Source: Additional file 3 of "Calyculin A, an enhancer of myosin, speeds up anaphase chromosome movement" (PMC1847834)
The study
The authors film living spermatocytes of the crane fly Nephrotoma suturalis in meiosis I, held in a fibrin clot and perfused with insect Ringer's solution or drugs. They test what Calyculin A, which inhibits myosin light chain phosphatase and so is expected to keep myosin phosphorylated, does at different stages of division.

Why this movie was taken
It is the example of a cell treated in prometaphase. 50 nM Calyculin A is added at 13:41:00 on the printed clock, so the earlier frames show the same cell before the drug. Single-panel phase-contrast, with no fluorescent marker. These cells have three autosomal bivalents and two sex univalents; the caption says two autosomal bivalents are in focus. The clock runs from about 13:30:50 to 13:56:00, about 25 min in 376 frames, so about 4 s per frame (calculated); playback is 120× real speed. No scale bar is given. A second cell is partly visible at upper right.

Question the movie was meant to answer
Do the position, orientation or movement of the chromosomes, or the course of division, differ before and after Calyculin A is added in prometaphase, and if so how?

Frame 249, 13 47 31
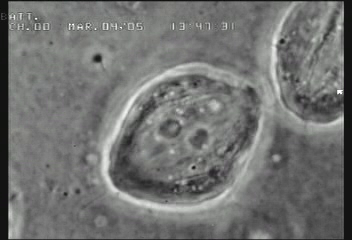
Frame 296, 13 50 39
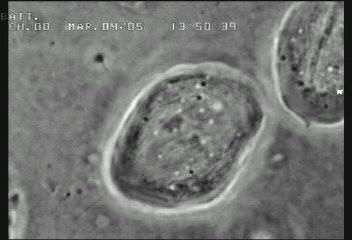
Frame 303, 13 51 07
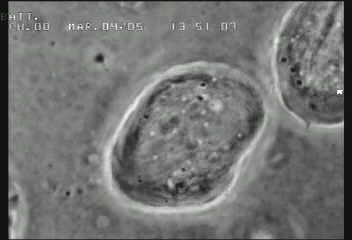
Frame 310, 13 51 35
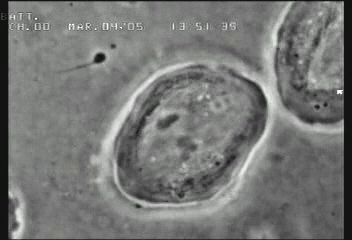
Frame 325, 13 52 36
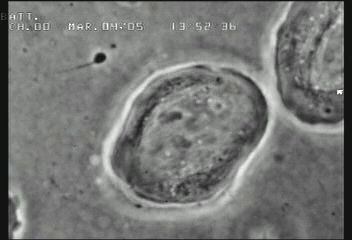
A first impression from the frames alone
Both cells develop a clear, organelle-poor rim beneath the surface over the same minutes after the drug. Seen: in the neighbour, granular cytoplasm lies close to the membrane before the drug, but from about 13:47 a smooth layer opens between membrane and granules and widens up to about 13:50. The main cell's upper flank and neighbour-facing end become smoother and granule-poor over the same period. This begins before the large refocus near frame 304 to 310. The notes treat the main cell's rim as a late, focus-limited feature; its appearance in a second cell makes an event private to one cell less likely. Established: Calyculin A broadly blocks PP1 and PP2A and is expected to keep myosin phosphorylated. Inference: an actomyosin layer may be contracting inward and sweeping organelles off the cortex, or organelles may be losing cortical attachment. Osmotic swelling or slow focus drift could look similar.

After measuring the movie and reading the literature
Organelles pull inward from the treated cell's edge
About five to six minutes after a phosphatase-blocking drug was added to dividing crane-fly sperm-forming cells, the granules in the visible part of one cell withdrew from its nearly stationary surface and left a smooth rim, and the cell beside it showed a rim only some minutes later.

First, what is missing: no vehicle-only perfusion, z-stack or myosin-inhibited prometaphase movie exists here, so the cause is untested. The claim that both cells change over the same minutes came out against: it holds in 1 of 2 cells.

In the neighbour, granules lie close under the membrane before the drug and for about four minutes after it. From about 13:46 they leave. Rim texture relative to the interior falls from 0.94-1.00 to 0.44, and the granule-free width grows to about 18 px. Optical flow is inward relative to the edge at 0.7-1.2 px/min in three of three sectors, against roughly zero or outward before the drug. Dark droplets end clear of the edge. One sector clears only weakly (1.51 to 1.07).

Focus is the main worry. The stretch is uncut and one clot particle keeps its appearance (0.97-0.99), but a second debris patch changes slowly. The drug-addition frames give a useful accidental control: frame 156 is at nearly the plane of frame 302 (0.93, 0.92), and the neighbour's ratio is 1.13 there (0.99 three frames later) against 0.44 at frame 302.

The main cell shows little change through frame 302; some sectors go the other way. By 13:54:20, with focus near the pre-drug plane, its upper flank has a rim (0.55 against 0.93). A second matched-plane comparison, frame 155 against frames 358-376, looks positive by eye but its texture test was mixed. Slight swelling (+5.6%) may contribute at that late time.

The same flow test in the other Calyculin movie gives about zero before and soon after the drug, and 0.36-0.48 px/min inward in the deeper band from about 10.5 min after it, on one flank; the shallower band moves less. The untreated cell gives -0.68 to +0.14.

The edge is nearly still while contents move inward, which speaks against outward blebbing as the whole story; the notched contour suggests that it contributes. I infer withdrawal of organelles from the cortex. Whether contractile actomyosin pulls them, or lost anchorage releases them, phase contrast cannot tell.

The paper reports blebbing, altered cortical actin and fewer non-kinetochore microtubules, not this rim. It cites cortical contraction by this drug in other cells, so I rate this a new case of a known kind. Decisive tests: z-stacks with membrane and mitochondrial dyes, vehicle perfusion, and Calyculin with an actin or myosin inhibitor.

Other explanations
1) Focus drift: explains the jumps at f303-309 and f357-358. Against it as the whole cause in the neighbour: uncut gradual change, stable particle, f156/f159 against f302. For it: lower-left patch changes steadily. About 15%.
2) Broad confluent blebbing: notched, lens-shaped neighbour contour from about f252, bleb-like bulges of the main cell late, blebbing reported by the paper. Against as main cause: edge static or slightly inward, -0.06 to +0.39 px/min. Likely contributes; about 20% as main cause.
3) Osmotic swelling: main-cell area +1% through f302, +5.6% at f350-356 (so it may add to the late main-cell rim); +19% at f359-376 follows a refocus. Neighbour area not measurable. About 10%.
4) Loss of microtubule-based tethering: the paper shows fewer non-kinetochore microtubules; not separable from actomyosin here; about 30% as mechanism.
5) Perfusion or a stage change in the neighbour: no vehicle movie, stage unknown. About 15%.

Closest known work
Nearest opened: PMC1847834, the source: same cells and drug; reports blebbing, broken cortical actin and fewer non-kinetochore microtubules, and cites Calyculin-driven cortical contraction in other cells. Left as new: the inward withdrawal of granules from a static edge, and its timing. PMC8218814 (opened by keyword): Calyculin in anaphase crane-fly cells, about tethers; no match for cortex, bleb, granul or cytoplasm. Abstracts only: PMC13064307 (organelle-free hyaline zone in Dictyostelium mutants, no drug), PMC7173961 (contracting actomyosin in extract droplets), PMC7759381 (organelle co-movement with actomyosin in egg cytoplasm), PMC6391022 (bleb fluid flow without volume change). Ten searches, open-access titles and abstracts only, found no such rim with Calyculin in spermatocytes.

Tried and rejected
Both cells changing over the same minutes: tested by texture and flow, not supported in the main cell. Texture ratio for the neighbour after f303: unusable, jumps to 1.2-1.7 because the refocused dark edge enters the band, although a smooth rim is visible. Single-line dark-band depth in the main cell: unreliable on its double halo; one neighbour line (nb ll2) was also unstable and the other rose only in the last window, 14.5 to 20.5 px. External-patch sharpness did not track focus. Frames 153-154 and 157-158 are out-of-focus views during drug addition.

